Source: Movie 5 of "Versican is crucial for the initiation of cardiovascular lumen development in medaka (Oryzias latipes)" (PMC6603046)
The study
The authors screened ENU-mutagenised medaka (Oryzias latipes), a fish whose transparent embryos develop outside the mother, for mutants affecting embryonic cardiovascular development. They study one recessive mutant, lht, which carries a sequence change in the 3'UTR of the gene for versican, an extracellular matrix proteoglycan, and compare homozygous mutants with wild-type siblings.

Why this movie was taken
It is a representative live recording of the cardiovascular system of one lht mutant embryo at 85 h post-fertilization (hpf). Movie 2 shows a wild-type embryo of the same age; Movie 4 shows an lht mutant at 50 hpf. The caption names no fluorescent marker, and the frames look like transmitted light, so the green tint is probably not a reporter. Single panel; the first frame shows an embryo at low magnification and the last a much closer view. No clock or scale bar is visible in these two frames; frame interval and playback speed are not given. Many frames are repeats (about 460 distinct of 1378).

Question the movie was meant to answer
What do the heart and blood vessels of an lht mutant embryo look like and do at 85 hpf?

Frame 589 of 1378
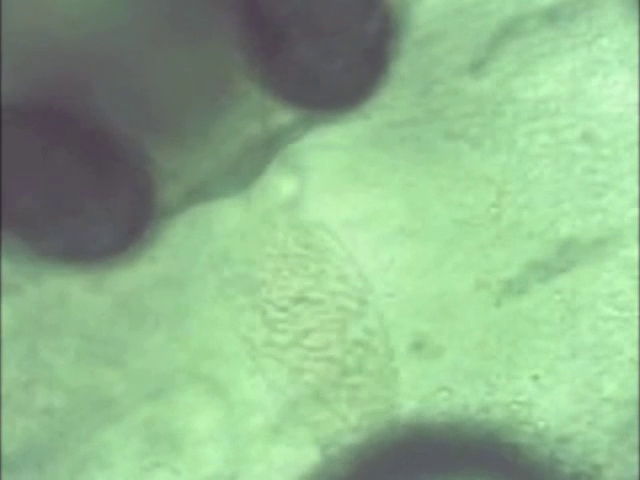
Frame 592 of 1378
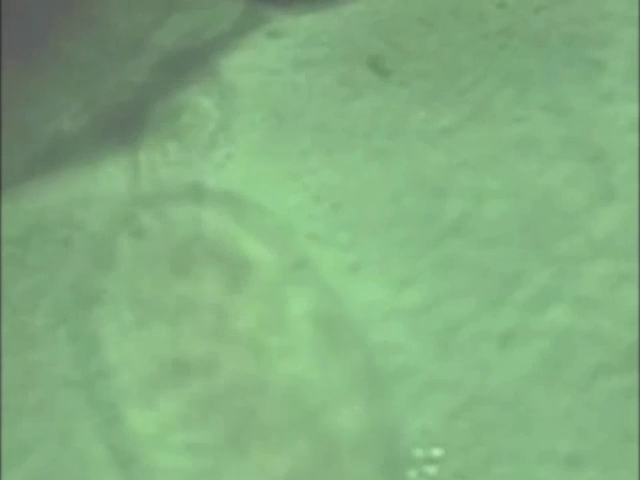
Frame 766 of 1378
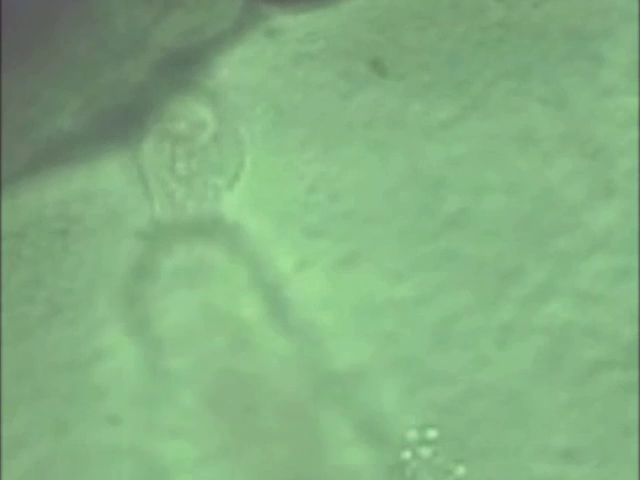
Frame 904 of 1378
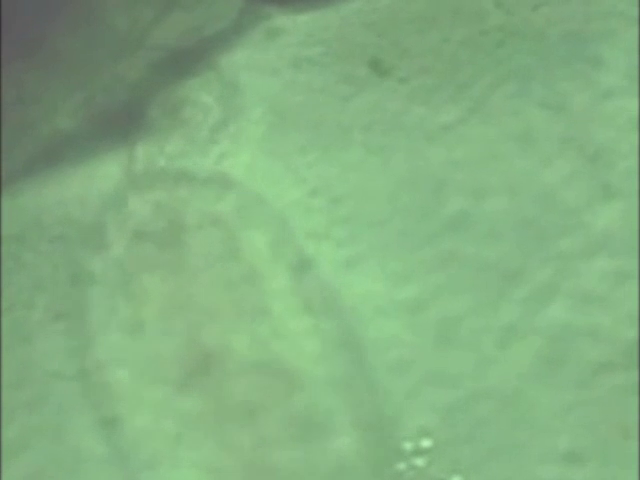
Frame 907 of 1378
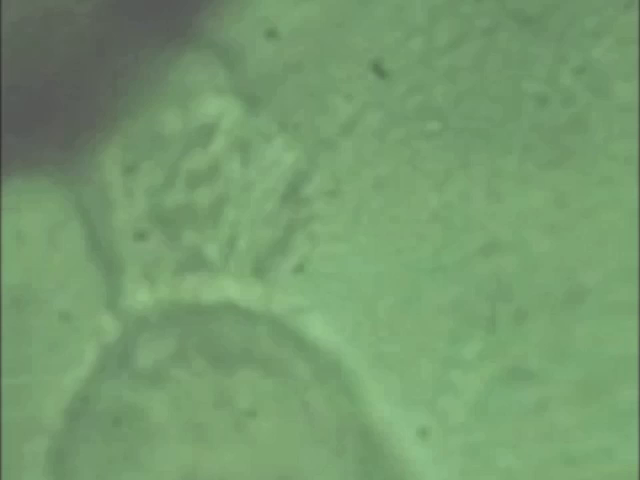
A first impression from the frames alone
The atrium's contents rearrange between matched phases of the beat while the heart wall returns to place. Seen: the sheet frames are about 39 frames apart, or three beats of about 13 frames, so frames 591, 630, 669, 709, 748, 787, 827, 866 and 904 catch the heart in nearly the same phase. The atrial outline, ventricular coil, head edge and yolk streaks are closely alike, but the patches inside the atrium differ every time. Because the neighbouring ventricle and yolk keep similar sharpness, refocusing is a weaker explanation than in the other clips. Inference: loose material, possibly blood cells, is stirred inside the atrium rather than being a fixed sheet of wall cells. This would mean blood cells form and reach the heart, so the missing yolk flow would be a failure of transport rather than a lack of cells.

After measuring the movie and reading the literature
Loose grains churn inside a mutant fish heart
In one medaka embryo with a versican mutation and no reported blood circulation, the beating heart holds loose grains, probably blood cells, whose pattern is different at every beat.

Two tests are missing: no blood-cell marker was filmed, and no other movie resolves a mutant heart lumen. The finding therefore rests on one clip of one embryo.

Within that clip it is real. The beat lasts 13.02 file frames, so frames 39 apart share a phase, and the field barely drifts. Among the nine named frames (36 pairs), interior texture correlates at 0.15, never above 0.34, while the ventricular segment correlates at 0.86 and the yolk at 0.89. Allowing 15-pixel shifts does no better than with random frames, and the residual pattern has no memory after one beat. The residual is over three times that of yolk and fills the chamber outline. Drift, refocusing, codec noise and a fixed cell sheet are poor explanations.

Some measurements are less tidy. The top wall returns imperfectly (0.47). A low phase-locked share is also found in still tissue, so it counts only together with the large residual. Bright spots at the chamber edge vary even more than the interior. The effect weakens when the chamber contracts.

Sharper frames of the same embryo show fine refractile grains packing the chamber. They are probably blood cells: the paper's Fig. 3D, an lht heart at 3 dpf, shows a lumen crowded with spindle-shaped free cells like the wild type's. Colour gives no support, since the patches are nearly neutral. Of two wild-type movies, neither is a clean control; Movie 1 is suggestive at best.

What is seen is loose material replaced at each beat. What is untested is its identity here, its direction of flow, its route into the heart and why it stays. Failed transport rather than lack of cells fits, but that support comes from the paper: alpha-globin:GFP cells form without circulating, and injected beads stay in the mutant heart.

The nearest published result is the source paper's own Fig. 3D. Blood moving back behind a closed outflow is known in zebrafish prkd2 mutants, and masses of blood cells in the heart in cold-reared medaka. What is left is live mixing in one embryo, and a tension: the text says blood cells stay in the ICM at 2.5 dpf, yet a 3 dpf micrograph and this 85 hpf movie show loose cells or grains in the heart. Cells may simply arrive later. Filming alpha-globin:GFP with a heart reporter from 50 to 85 hpf would test identity and route. The images of Fig. S6 remained unopened at the call limit.

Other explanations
1. Loose non-blood material (shed endocardial cells, yolk granules, debris): about 9%. For: no marker, neutral colour. Against: Fig. 3D cell shapes match the wild-type cells; supplement legend reports no apoptosis in the heart at 50 hpf, which is 35 h earlier. 
2. Fixed wall or endocardial cells seen at changing phase or tilt: about 2%. For: top edge repeats imperfectly. Against: interior correlation 0.15 in 36 pairs, 15 px shift search no better than random, no memory after one beat. 
3. Refocusing: under 1% for this clip; ventricular segment and yolk correlate at 0.86 and 0.89. It does spoil the other two clips. 
4. Compression or camera noise: under 1%; residual 3-4 times that of yolk, bounded by the chamber and correlated across colours (0.88-0.91).

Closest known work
Nearest: PMC6603046 (source, opened): Fig. 3D already shows the cells in a fixed mutant heart, and beads pool there. Different: its text places blood cells in the ICM, and live mixing is not described in the passages read. 
PMC7969590 (zebrafish prkd2 s411, opened by passages): outflow stenosis with a beating heart, blood moving back from ventricle to atrium and lost circulation; different gene and fish, and circulation starts first. 
PMC3936829 (cold-reared medaka, opened by passages): back-and-forth flow and masses of blood cells in heart and vessels around hatching; same species, different cause. 
Left as new: only the live, beat-by-beat replacement of loose chamber contents in one lht embryo at 85 hpf, and the unremarked tension between the ICM statement and Fig. 3D.

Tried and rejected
Haemoglobin colour: uninformative, patches nearly neutral. Lag-39 map in clips 295-589 and 907-1378: spoiled by refocusing; match at lag 39 only 0.41 and 0.36, and residual also appears on eyes, bubble and walls. Lag-39/random residual ratio: 0.82 in the interior but also 0.76 in the still yolk, so not discriminating alone. Movie 4: follows edges and yolk margin. Movie 2: moving heart edge dominates. Movie 1 as a positive control: now judged only suggestive. Passage into the head-side segment: residual about twice the yolk's and on moving edges, so not shown. Direction of flow: about four distinct frames per beat, too few to track.

